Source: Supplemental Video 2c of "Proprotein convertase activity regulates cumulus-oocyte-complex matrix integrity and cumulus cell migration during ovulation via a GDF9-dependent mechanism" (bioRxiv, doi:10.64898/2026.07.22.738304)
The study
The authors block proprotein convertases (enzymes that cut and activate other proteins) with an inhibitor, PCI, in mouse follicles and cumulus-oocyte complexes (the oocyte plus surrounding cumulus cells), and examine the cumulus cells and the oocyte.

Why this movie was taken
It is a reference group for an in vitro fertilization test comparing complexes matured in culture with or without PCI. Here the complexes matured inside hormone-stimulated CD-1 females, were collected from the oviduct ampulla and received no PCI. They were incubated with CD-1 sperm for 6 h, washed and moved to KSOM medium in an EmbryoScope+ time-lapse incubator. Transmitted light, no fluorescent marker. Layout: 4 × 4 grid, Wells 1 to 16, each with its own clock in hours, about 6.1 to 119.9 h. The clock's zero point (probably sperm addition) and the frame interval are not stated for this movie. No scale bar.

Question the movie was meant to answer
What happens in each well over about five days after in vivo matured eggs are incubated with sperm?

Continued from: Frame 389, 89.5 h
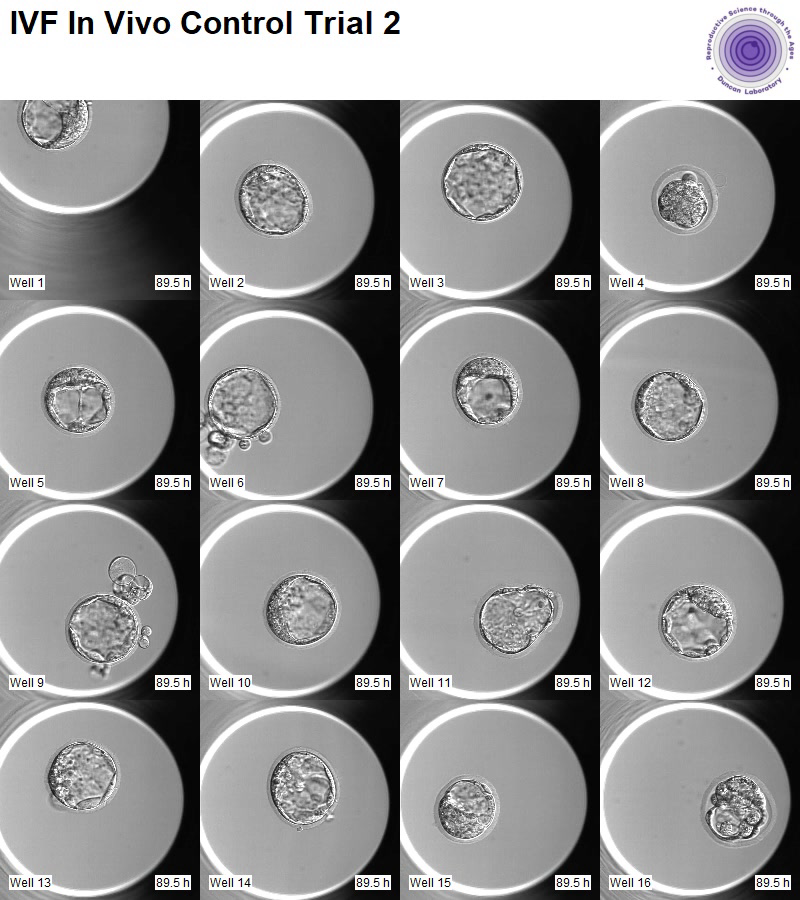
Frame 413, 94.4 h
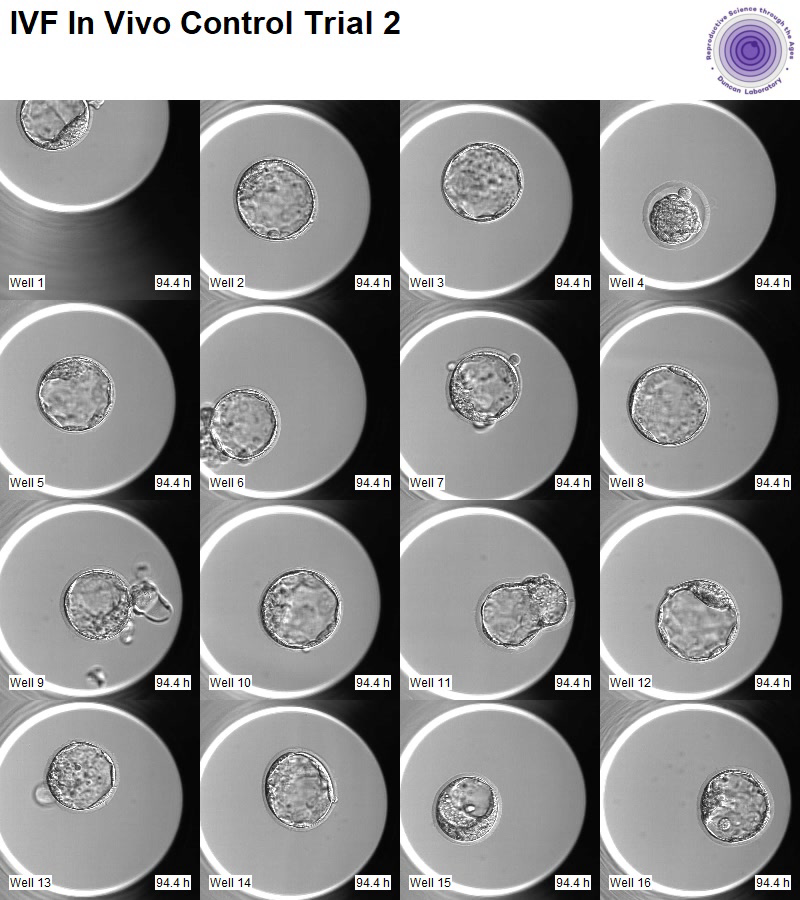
The blastocysts keep pumping fluid and expanding, and more now push trophectoderm through the zona. Wells 2, 5, 8, 10 and 12 enlarge against thinned coats. Small vesicles emerge from Well 7 at 92.8 h, reaching several sites by 94.4 h, and Well 13's bulge grows from about 92 h. Well 11 advances through a narrow opening, with dense cells now in its outer lobe; the constriction is probably the zona's rim.

Expansion is not one-way. Well 15 loses its small cavity by 90.3 h, regains it from 91.1 h and then shows it clearly beside a thick cell mass. Well 9's outer vesicle collapses between 93.6 and 94.4 h. Well 14 blows out a rounded vesicle at 93.2–94.0 h, which is nearly gone at 94.4 h as its embryo shrinks slightly. Leaky junctions or actomyosin contraction probably let fluid escape, and blastocysts often re-expand afterward.

Well 16 recovers from its earlier collapse: its cavity widens from about 91 h, the loose cells flatten into a smoother wall by 92–93 h, and one rounded cell is left over the cavity. Its epithelium must therefore have resealed well enough to hold fluid. Only Well 4 stays compact, without a cavity.

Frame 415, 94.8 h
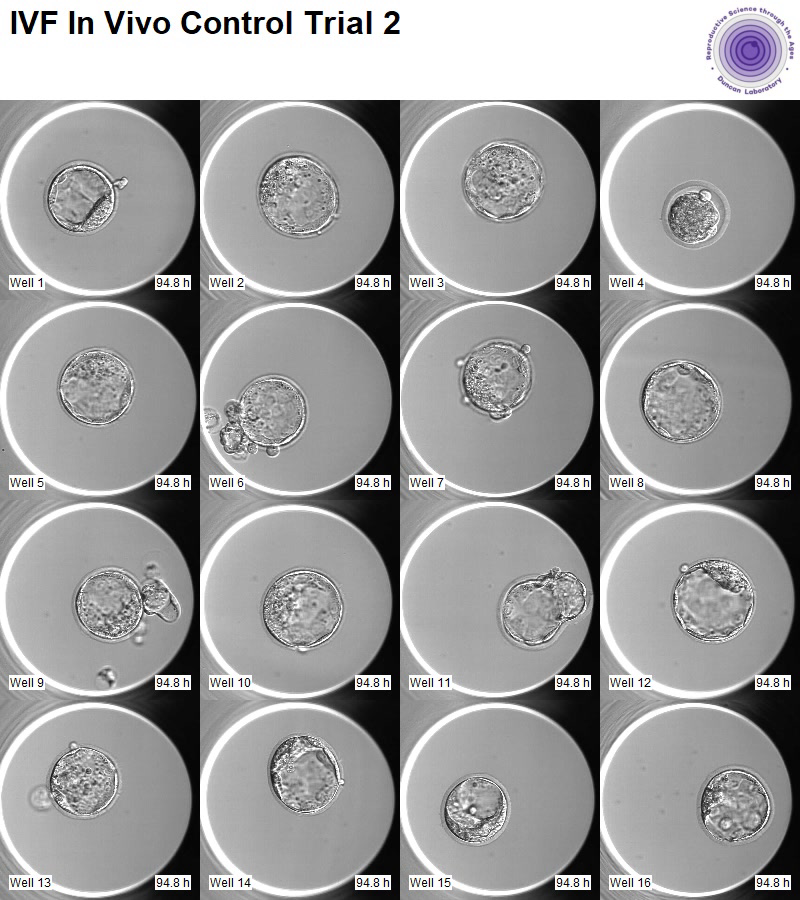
The blastocysts hold their state over these 24 minutes, with no clear new expansion, collapse or hatching. The wells were recentred and refocused between 94.6 and 94.8 h, so the new texture in Wells 2, 3 and 5 is probably granular trophectoderm coming into focus, not a sudden change in the cells.

The new view completes Well 1: its blastocyst has a wide blastocoel, a dense cap beside it that is probably inner cell mass, and a small stalked protrusion outside the zona, likely trophectoderm squeezed through a narrow opening. Well 6 now shows a cluster of separate rounded vesicles or cells outside its zona, while the cavity inside stays large. This suggests that the leading material extruded or fragmented without emptying the blastocyst.

Well 14 shows a thick crescent of cells beside its cavity and still has a gap under the zona, so it has not fully re-expanded. Well 16 keeps its probable cavity, and Well 4 remains compact without one.

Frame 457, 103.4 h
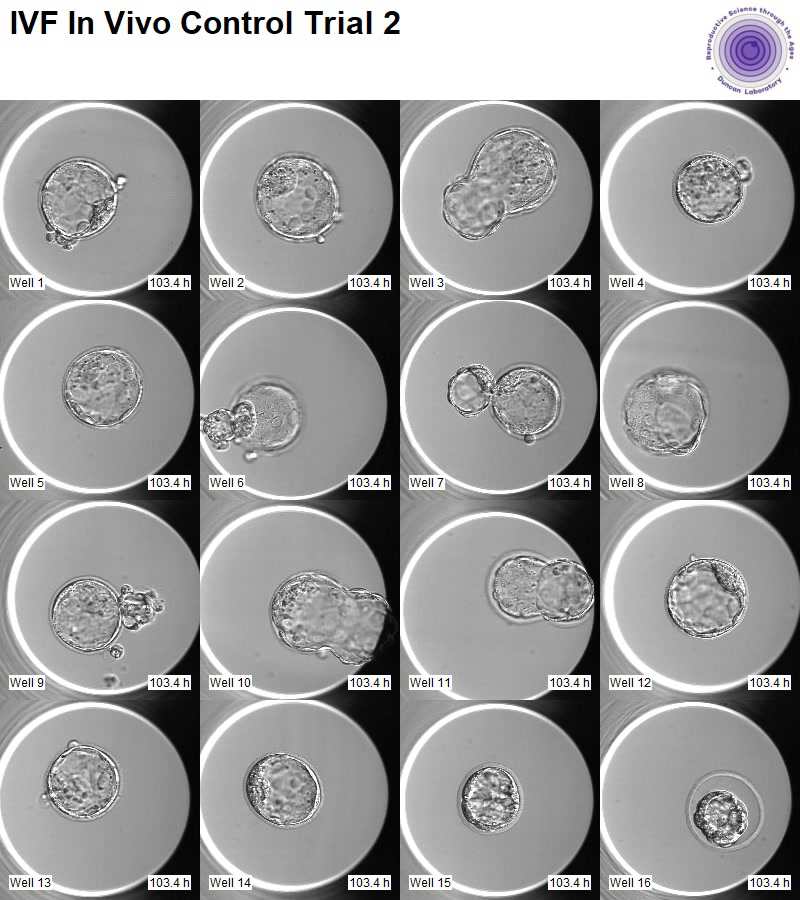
The blastocysts move from expansion into hatching, squeezing trophectoderm and fluid through the zona. Well 3 is enclosed at 97.6 h, bulges from about 98.9 h and is two-lobed by 100.5 h. Well 10 carries small outer buds until 100.3 h and then opens into a broad lobe within about 40 minutes. Well 7 instead builds a cavity-containing outer lobe through a narrow neck, so opening size probably limits escape. Well 8 buds at about 102 h, and the overlapping lobe at 103.4 h is probably the same site seen face-on. Other work credits blastocoel pressure plus a trypsin-like embryonic protease (PMC1713233).

Well 4, the last without a cavity, shows small clear spaces at 96.6 h and a cavity by 97.0 h, nearly fills its zona and is budding by 103 h, so its blastulation was delayed.

Many embryos suddenly lose fluid. Well 13 collapses at 95.4–95.8 h, Well 15 at 96.6–97.0 h just after pushing a vesicle out, Well 12 at 100.5–100.7 h and Well 16 at 102.8–103.0 h. Wells 5, 14 and 15 shrink in the same 12-minute step at 100.1–100.3 h, by chance or through a shared disturbance. Projected area typically drops 10–20% within a frame or two and regrows over hours, as expected of a quick leak or contraction followed by slow ion-driven pumping. Wells 5, 13 and 15 had trophectoderm outside the zona when they collapsed, so herniation may open the leak. Well 16's recovery is still uncertain.

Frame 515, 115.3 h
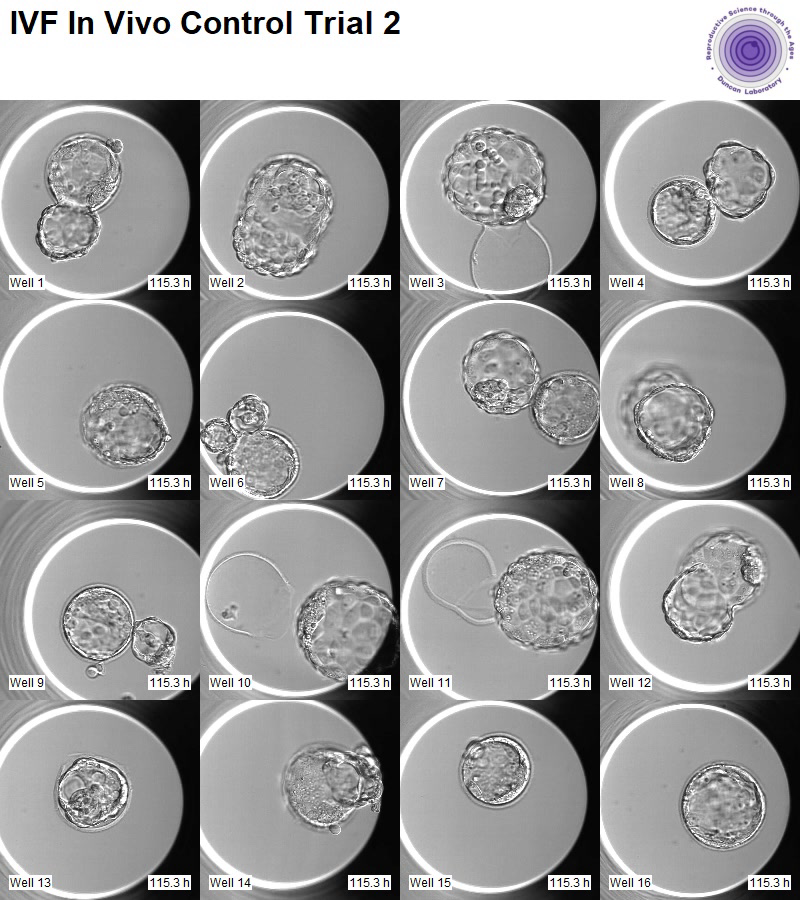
The blastocysts now complete hatching, with three leaving their zonae as intact, fluid-filled embryos. Well 11 slips out between 105.8 and 106.2 h, Well 3 between 108.1 and 108.5 h and Well 10 by 110.3 h, each beside an empty coat. The last step is fast: an embryo that sat two-lobed for hours leaves within minutes. Well 10's coat retains a small body, probably polar-body remnants. Freed of that restraint, they remain expanded with cobbled trophectoderm, and Well 3 shows a compact clump, probably inner cell mass, next to its empty coat.

Wells 2, 5 and 12 begin broad herniation around 109–110 h, and Well 14 follows at about 113 h. Wells 1, 4 and 7 grow large lobes through narrow necks; Well 1's deflates at 109.7–111 h and refills. Well 7's outer lobe holds a dense clump from about 106 h, so the inner cell mass has probably squeezed through. Well 15 re-expands and pushes out a small stalked vesicle from about 108 h.

Fluid loss proves recoverable: Well 16 largely refills by about 106 h and later fills its zona, while Well 9's ragged extrusion re-inflates from about 111 h, suggesting restored epithelial sealing and ion-driven pumping. Well 13 collapses at 112.2 h, re-expands and bulges by 113.4 h, then collapses again by 113.8 h. Wells 15 and 16 remain mostly enclosed.

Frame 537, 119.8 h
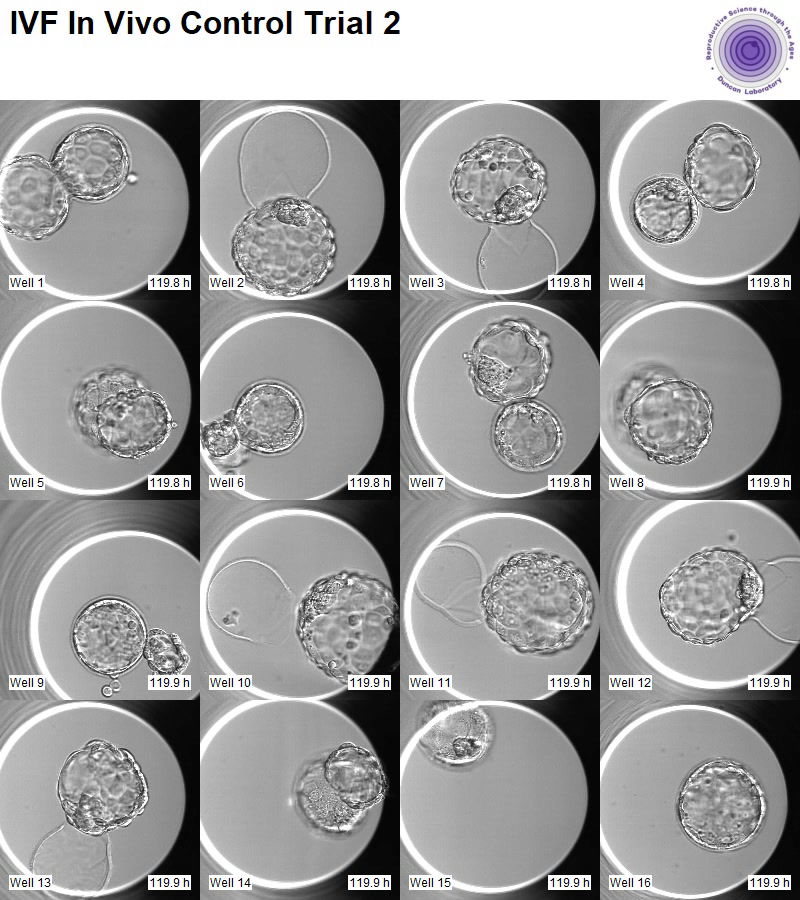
Three more blastocysts hatch, leaving six in or just beyond empty zonae. Well 2 slips free between 116.5 and 117.1 h, and Well 12 by 119.9 h. Well 13 recovers from contraction, bulges by 117.5 h, is still mostly inside at 119.4 h and is out by 119.9 h, so its earlier fluid loss was reversible. In Wells 12 and 13 the dense clump, probably inner cell mass, lies at the zona opening, suggesting that mural trophectoderm led and the clump came last. Once most of the embryo is outside, re-expansion and cell contraction probably pull the rest through quickly. Hatched embryos can still lose fluid: Well 3 shrinks visibly between 118.7 and 119.4 h.

Narrow necks still hold Wells 1, 4 and 7 in two lobes. Well 9's extruded lobe works as a slow pump with a sudden leak. It collapses at about 115.9, 117.3 and 119.4 h, each time losing roughly a third or more of its projected area within a single 12-minute frame, and refills over 1–2 h in between. Repeated collapse of the outer lobe is common in mouse blastocysts held by a small opening (PMC5383253). Well 16 remains expanded but enclosed. Well 15, still mostly inside its zona, keeps a small bud until 118.8 h, then moves to the edge and cannot be fully viewed.

All sixteen eggs cleaved and apparently reached blastocyst, a strong benchmark with variable hatching.

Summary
The mouse embryo divides its egg cytoplasm into smaller cells, joins them into a sealed epithelium, then uses fluid pressure to leave its zona. At 6.1 h all sixteen eggs were uncleaved; probable pronuclei were clearest around 9–12 h in some. First cleavage ran from about 15.8 h (Well 16) to 19.5 h (Well 5, irregular until about 23 h). After a long two-cell stage, when the embryonic genome normally activates, they reached about four cells between 37.8 and 44.4 h. A third cleavage followed at about 49–56 h, and most had begun compacting by 61.6 h, some loosening again as cells rounded for division.

Well 6 showed the first blastocoel, at about 75 h. Fifteen embryos had formed cavities by 89.5 h, although Well 16 lost its first one at 85.6 h and rebuilt it from about 91 h; Well 4 followed at 97.0 h. Trophectoderm pumping presumably drove expansion, interrupted by sudden collapses and slow refilling in many wells. Well 11 was the first out of its zona, by 106.2 h; six embryos were out or essentially out by 119.9 h.

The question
All sixteen eggs cleaved and apparently formed blastocysts. By 119.9 h, Wells 2, 3, 10, 11, 12 and 13 had hatched or nearly hatched; Wells 1, 4–9 and 14 were partly herniated; Well 16 was enclosed, and Well 15 was mostly enclosed with a small bud when last clearly seen at 118.8 h. The movie answers the developmental question clearly: 21.1, 44.4 and 61.5 h show cleavage and compaction, 94.8 h blastocysts, and 119.8 h hatching. It answers fertilization only partly. Pronuclei were not counted reliably and no sperm-free eggs are shown, so parthenogenesis is not strictly excluded. It also cannot show PCI's effect, whether these wells represent all eggs collected, or whether the blastocysts could implant.

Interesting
1. The embryos that got out mostly left tail first. In Wells 2, 3, 12 and 13 the dense clump, probably inner cell mass, faces the empty zona at 119.8 h, and in Well 10 dense cells lay opposite the opening, suggesting that mural trophectoderm led. Wells 7 and 11 had dense cells in the outer lobe early, and embryos can rotate. In other work only about a fifth of CD-1 blastocysts began hatching in the class farthest from the inner cell mass (PMC7015891), so this may reflect which embryos finish, not where all begin. Confidence: low to moderate. Test: follow CDX2 and NANOG reporters in 3D through hatching.

2. Opening size may limit escape. Wells 1, 4 and 7 stayed two-lobed at narrow necks, whereas Well 10 widened to a broad lobe and got out. In other mouse IVF embryos most had narrow openings, and those that hatched completely by 120 h were among the few with wide ones (PMC5383253). The cause is uncertain: local protease activity, zona stiffness or pressure could each contribute. Test: laser-cut openings of set widths, with and without inhibitors of trypsin-like proteases.

3. Cleavage timing carried over from one division to the next but predicted cavity timing poorly (rank correlation about 0.8 for first against second cleavage, about 0.35 and not significant for first cleavage against cavity onset, sixteen embryos). Well 13 cleaved late yet cavitated early, Well 2 the reverse, and Well 16, the first to cleave, lost its first cavity. This could mean that epithelial sealing and pumping vary independently of the cell cycle. Confidence: moderate for these wells, low in general. Test: time many embryos, count nuclei and measure tight-junction leakage.

